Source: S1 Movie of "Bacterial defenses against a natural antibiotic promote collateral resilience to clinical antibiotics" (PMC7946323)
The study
The authors work with the opportunistic pathogen P. aeruginosa (strain PA14), which makes its own redox-active toxin, pyocyanin (PYO), and test whether PYO affects how bacteria respond to clinical antibiotics such as the fluoroquinolone ciprofloxacin.

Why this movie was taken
It follows single cells after a transient drug treatment. Wild-type cells, which produce PYO, express mApple (magenta); Δphz cells, which cannot make PYO, express GFP (green). Both proteins are driven by the rpsG promoter and simply mark the strain. The strains were grown separately in glucose minimal medium, exposed separately to ciprofloxacin (10 µg/mL, 4 h), washed, mixed and placed together on an agarose pad of the same medium with no ciprofloxacin or added PYO. One field of view, two-colour fluorescence overlay, 37°C, one frame every 15 min for 15 h; the printed clock is hours:minutes on the pad. Scale bar 20 µm.

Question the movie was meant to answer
After the ciprofloxacin is removed, what do cells of each strain do over time, and does the PYO producer differ from the nonproducer in whether or when it grows?

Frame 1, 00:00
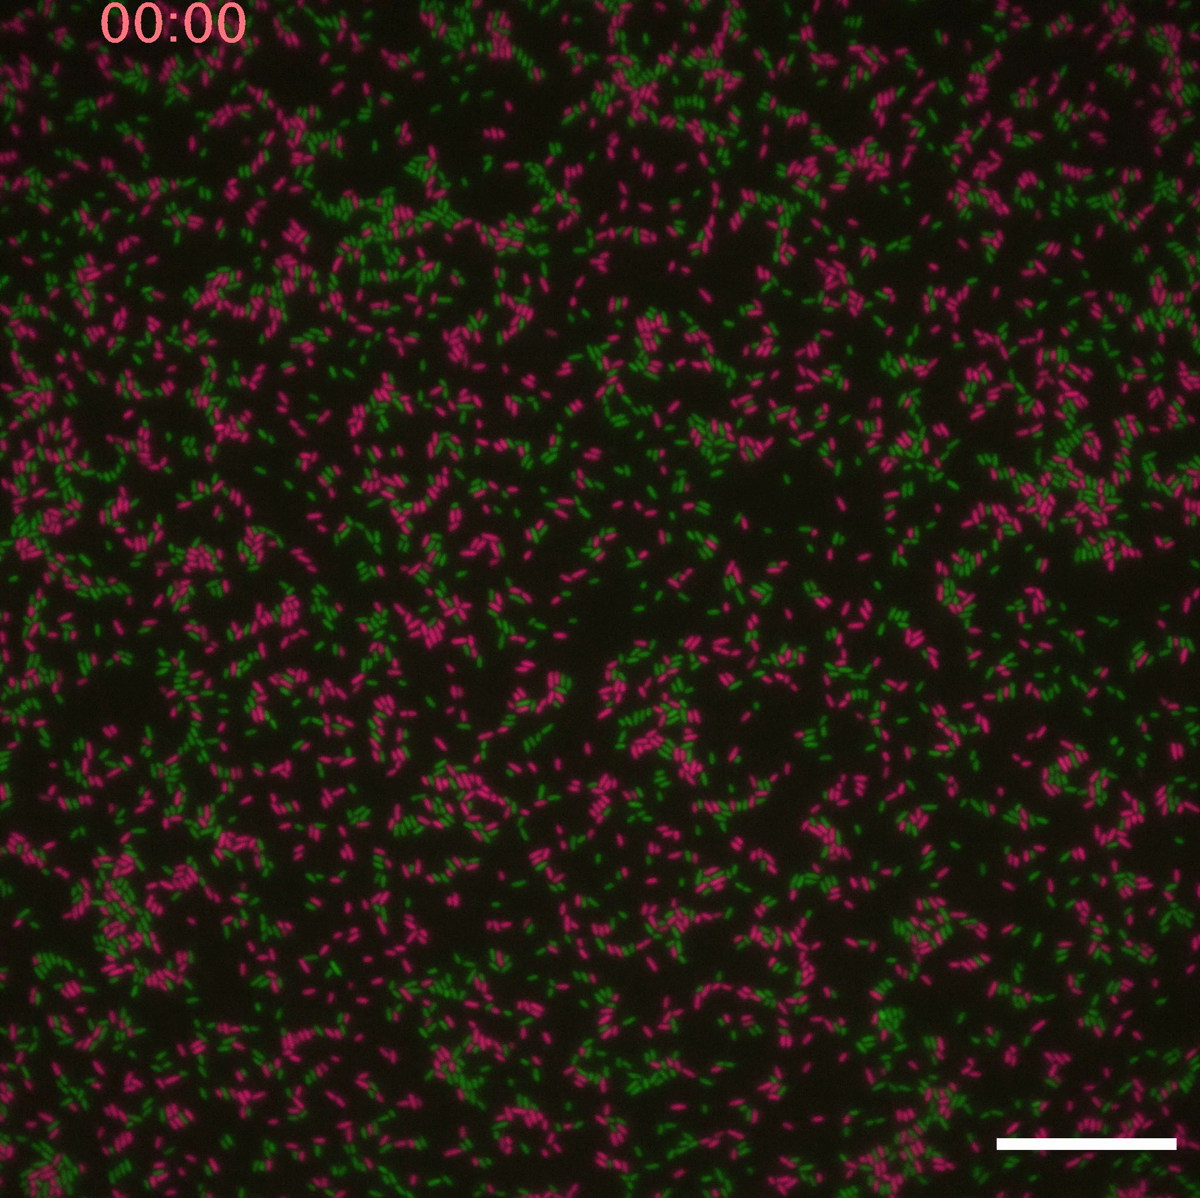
Two strains of *P. aeruginosa* now share a drug-free pad after four hours in ciprofloxacin, and what they do next depends on how much DNA damage each cell carries and can repair. Ciprofloxacin traps DNA gyrase and topoisomerase IV on cut DNA. From other work, the resulting double-strand breaks trigger the SOS response, which induces repair and blocks division, so damaged cells that still grow become filaments. Wild-type cells, marked by mApple, make PYO, usually when cultures become dense and growth slows. PYO oxidizes the regulator SoxR, which switches on the efflux pump MexGHI-OpmD. That pump can export some fluoroquinolones, and cells lacking it are more sensitive to ciprofloxacin [PMC10390050], so producers may have entered treatment already protected; Δphz cells, marked by GFP, lack this self-made signal.

At time zero, both strains are short, intact rods roughly 1.5–2 µm long, interspersed singly and in small clusters in nearly equal numbers, about 1,400 of each. Almost none are filamentous, so the cells probably grew little during treatment, as expected if the cultures were near stationary phase. Both markers still fill the cells, but stable fluorescent protein can outlast viability, so this frame cannot separate survivors from doomed cells. Only later elongation, division or lysis can do that. Because the strains are mixed on one pad, they share its nutrients, and any difference should mainly reflect their history before and during treatment.

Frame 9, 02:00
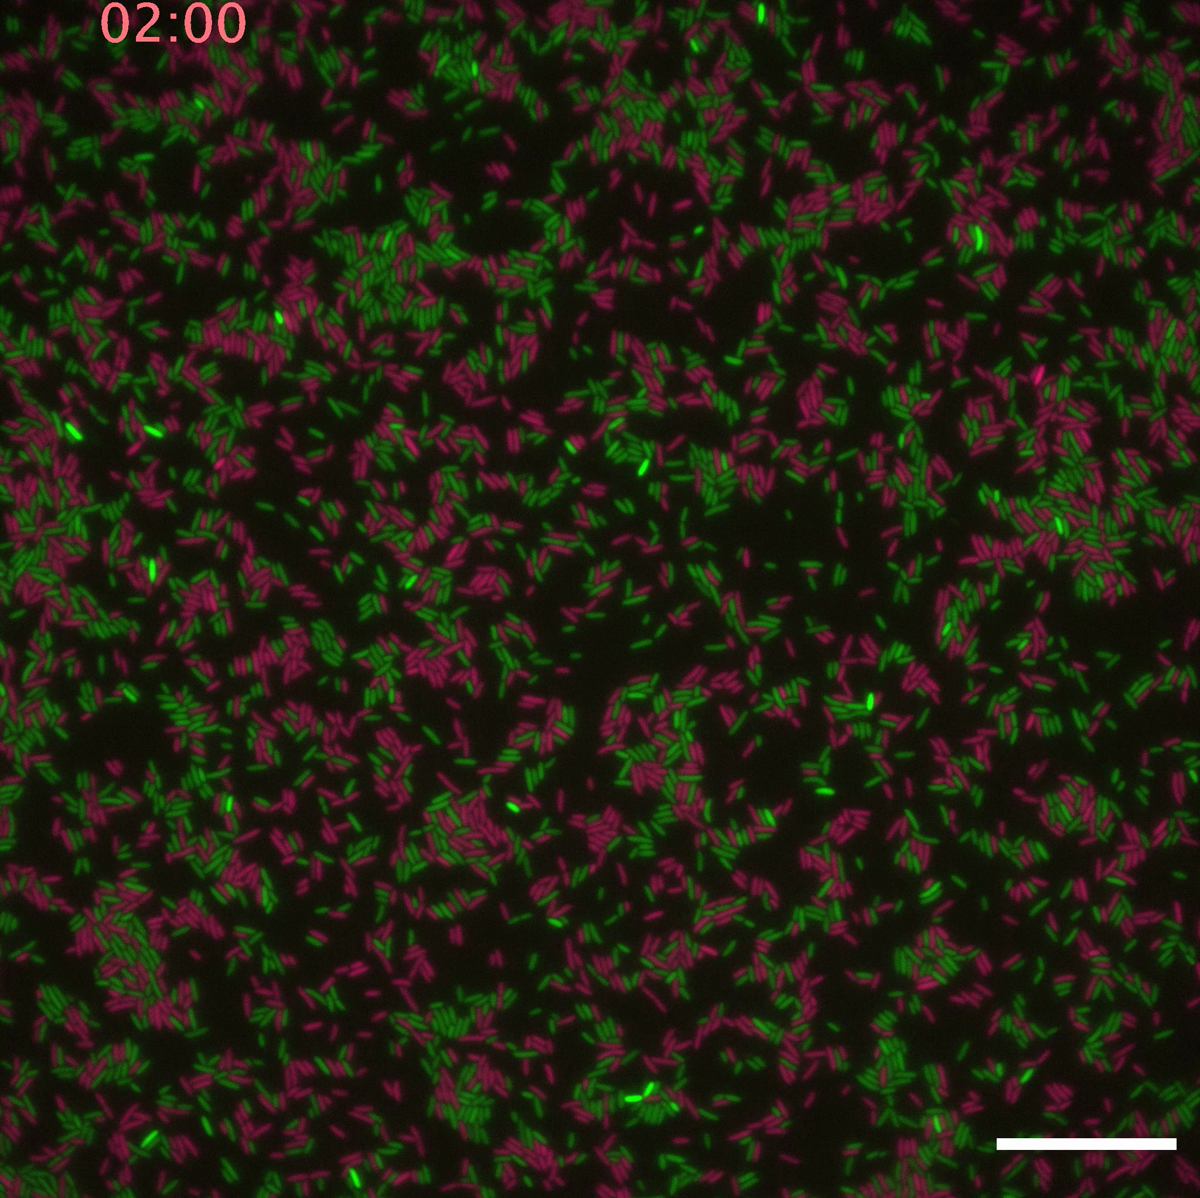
Most cells of both strains have restarted biosynthesis and are elongating, so ciprofloxacin has not stopped metabolism or wall growth. Rods are visibly longer and fuller by about one hour, and by two hours the typical rod of either strain is about a third to a half longer than at the start, packing its cluster tighter. I see no clear wave of division. That fits SOS-induced division inhibitors holding back septation, but cells leaving a starved state also enlarge before dividing, so modest elongation is not yet filamentation and does not predict survival. Neither strain is obviously ahead.

From about 45 to 60 minutes, scattered Δphz cells become far brighter in GFP and mostly stay so, without unusual elongation. Probably they keep making GFP while growing too little to dilute it, though altered physiology in dying cells is possible. mApple dims across wild-type cells; dilution by growth contributes, but bleaching may too, so dimming alone does not indicate death.

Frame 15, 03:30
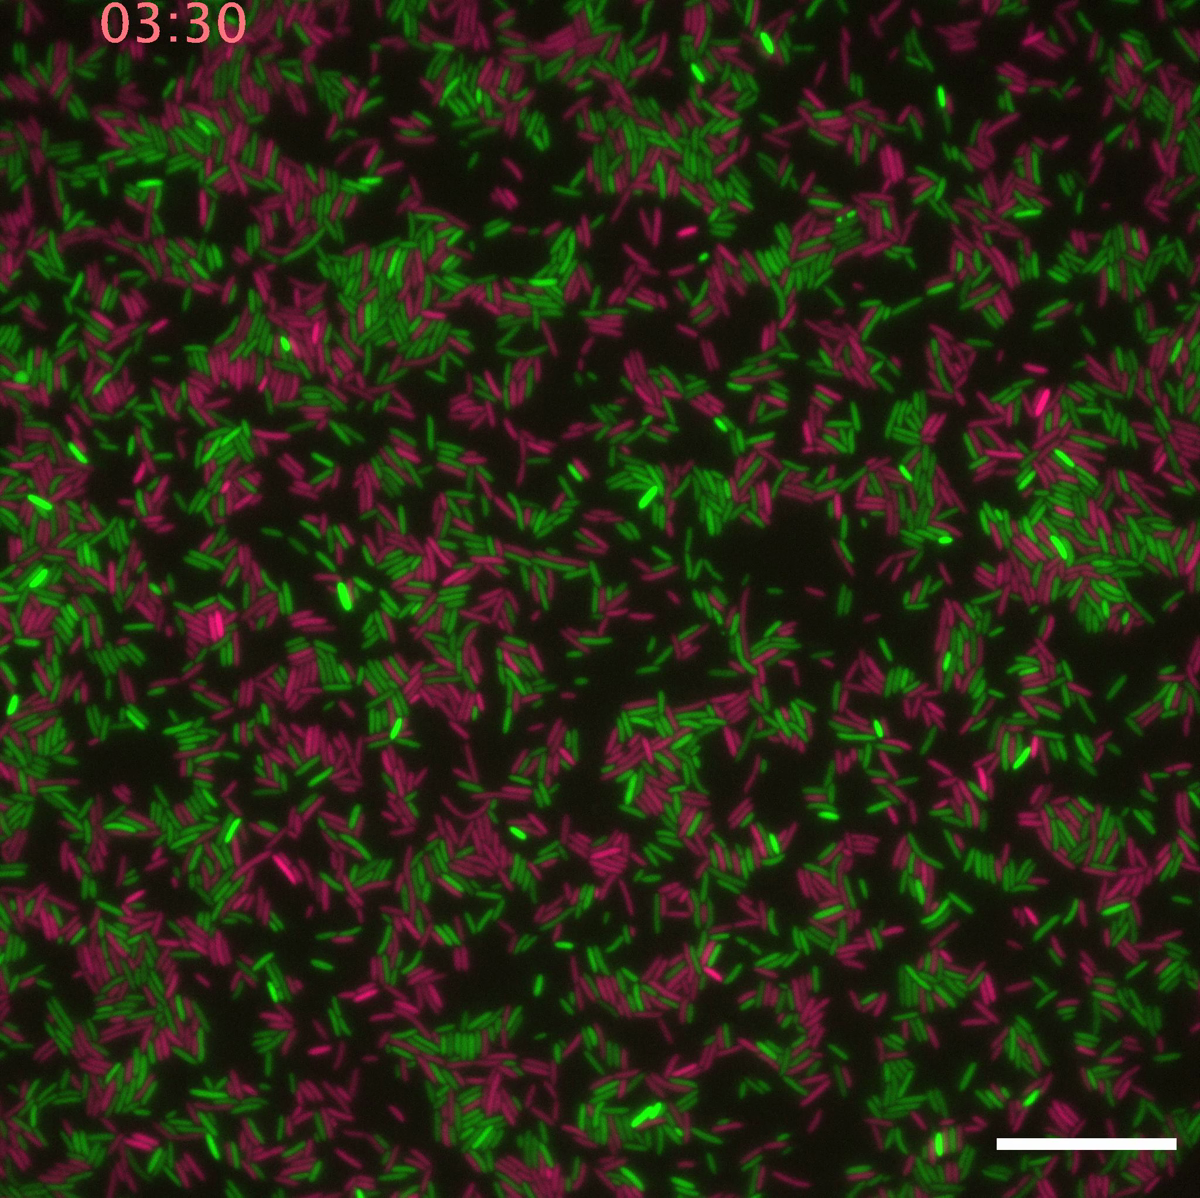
Both strains keep building cell mass while division lags, and the first damaged cells now begin to die. Most rods lengthen further and push neighbours into tighter packs. A minority of each strain now forms long, sometimes bent cells, while others stay short, especially in the sparse central gaps. This spread fits cell-to-cell differences in DNA damage and repair, with SOS-induced division inhibitors probably blocking septation in the longest cells. I see no clear microcolony from repeated division and no consistent lead for PYO producers.

From about 03:00, whole rods of both strains start to vanish between frames while their neighbours stay, at roughly 2–3% of cells per frame, most likely by lysis. Earlier losses were only scattered.

Wild-type cells now also become abnormally mApple-bright, so this state is not peculiar to Δphz. Some bright cells of both strains look stout. Most brighten steadily over half an hour to two hours, which fits marker building up faster than growth dilutes it, although a change in pH or envelope integrity is not excluded. One isolated Δphz cell in the central gap brightens from 02:15 to 02:45 and is gone by 03:00, so in this cell brightening came shortly before death.

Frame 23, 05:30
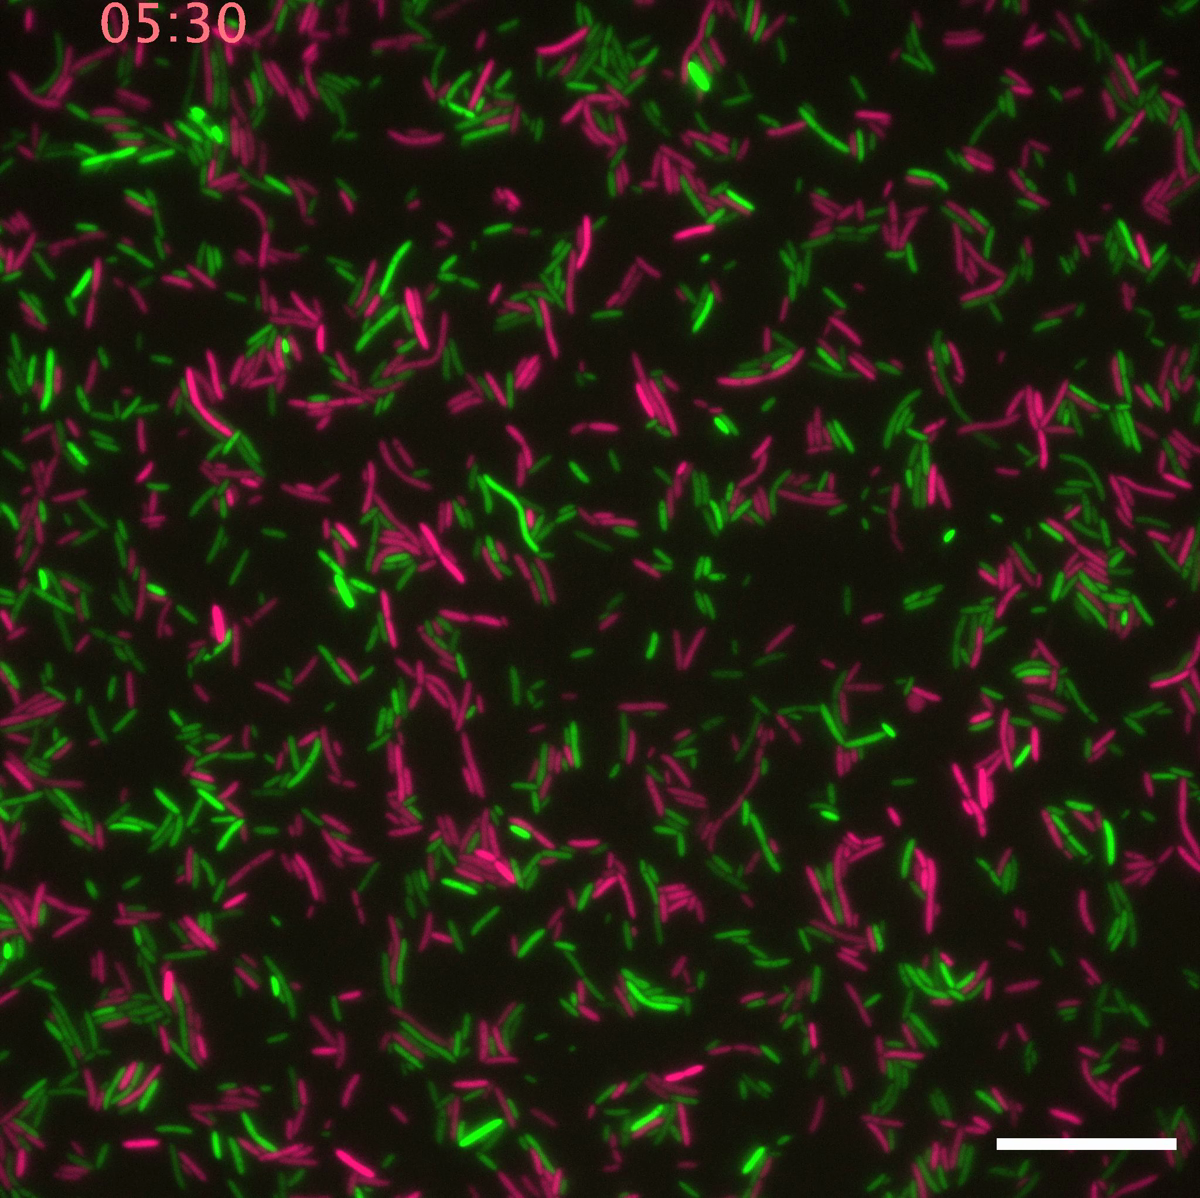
Mass cell death now dominates, with cells of both strains vanishing mostly by lysis. The losses that began around 03:00 climb steadily, and at their height, between about 04:30 and 05:30, some 5–10% of the remaining cells go in each quarter hour. By 05:30 packed clusters have thinned and well over a third of the cells present at 03:30 are gone. Neighbours stay in place and in focus, so detachment or focal drift is a poor explanation for most losses. Whole rods disappear between frames, suggesting abrupt rupture, and one wild-type rod is caught rounding into a pale sphere at 05:30. In other work, *P. aeruginosa* rods exposed to ciprofloxacin turn into round cells that burst, a RecA-dependent lysis driven by the endolysin of the pyocin gene cluster [PMC4834629]. That could operate here, with the delay reflecting restarted synthesis; prophage induction or envelope failure could contribute.

Some abnormally bright cells vanish while others persist, so brightness alone does not predict death. Many remaining cells, especially wild-type ones, lengthen, bend and brighten, consistent with continued synthesis while septation is blocked. Neither strain is spared: each has lost about 40% since 03:30. No dividing microcolony is evident. Early regrowth alone was therefore not a sign of recovery.

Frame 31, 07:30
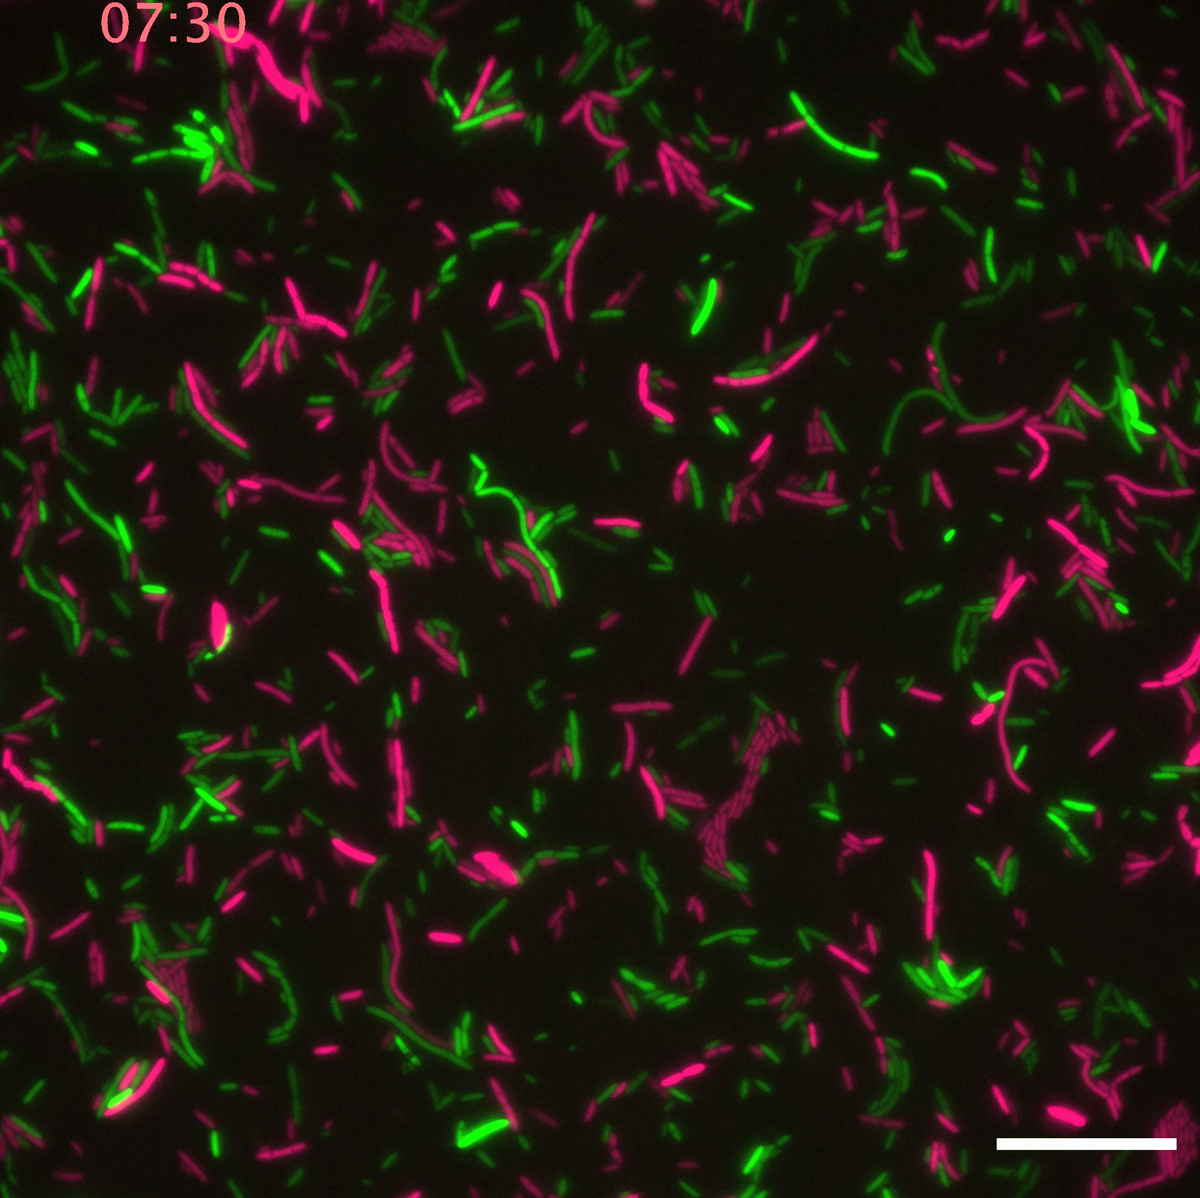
True recovery has begun in a few wild-type cells: they escape the division block and found microcolonies, while death continues around them. In the sparse central area, a thin wild-type filament thickens into a strand of side-by-side cells by about 06:45 and a packed colony of dozens of short rods by 07:30. Similar wild-type groups appear at the top, lower left and lower right. Probably their DNA breaks are repaired, SOS shuts off and septation resumes along the filament. Their dim mApple fits dilution by rapid growth.

This founder elongated first, so filamentation can lead to recovery as well as death; in *E. coli*, fluoroquinolone persisters also filament extensively under strong SOS induction before returning to normal rods [PMC6414640]. Most elongated cells still fare differently: some bright filaments of both strains lengthen without obvious division, and others vanish between frames, probably by lysis.

I see no comparable Δphz colony. This is the first strain difference, consistent with PYO-induced efflux limiting damage during treatment, but it rests on a handful of founders.

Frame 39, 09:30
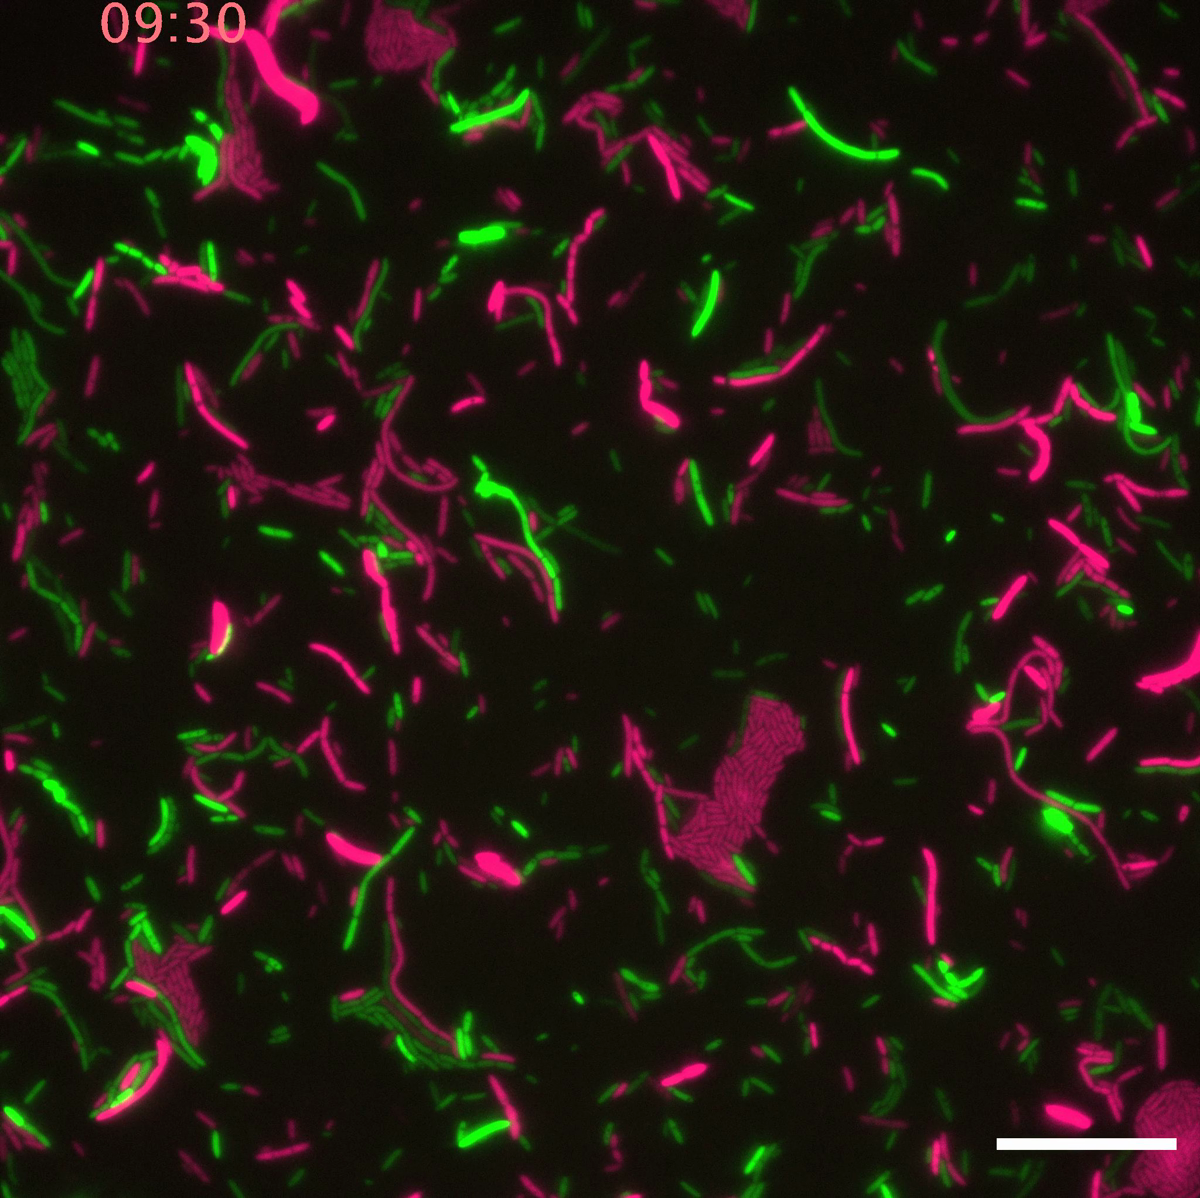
Recovery is now exponential growth by a few founders, while most of the other cells stay arrested or die. The central wild-type colony grows about two-and-a-half- to threefold in area in two hours and stays a tight sheet of short rods, so septation keeps pace with elongation. This implies a doubling time very roughly between 75 and 100 minutes. The other wild-type colonies, at the edges of the field, expand too. Their descendants probably carry repaired chromosomes, with SOS off.

Δphz cells now recover as well. In the lower part of the field, a long Δphz filament starts to break into short cells from about 08:15, and by 09:30 it is a raft of side-by-side, GFP-dim rods. It is smaller than the leading wild-type colonies and began dividing about two hours after the central one, so nonproducers are not unable to regrow; the difference may be in how many recover and when. A stack of long Δphz rods at the left edge lengthens without becoming short cells, so that group is not yet a recovery.

Death continues. Several rods of both strains around the central colony vanish between frames, and most of a long, bright wild-type filament disappears between 09:15 and 09:30. Other filaments widen or bulge in both strains, suggesting that continued synthesis without division is straining control of wall shape.

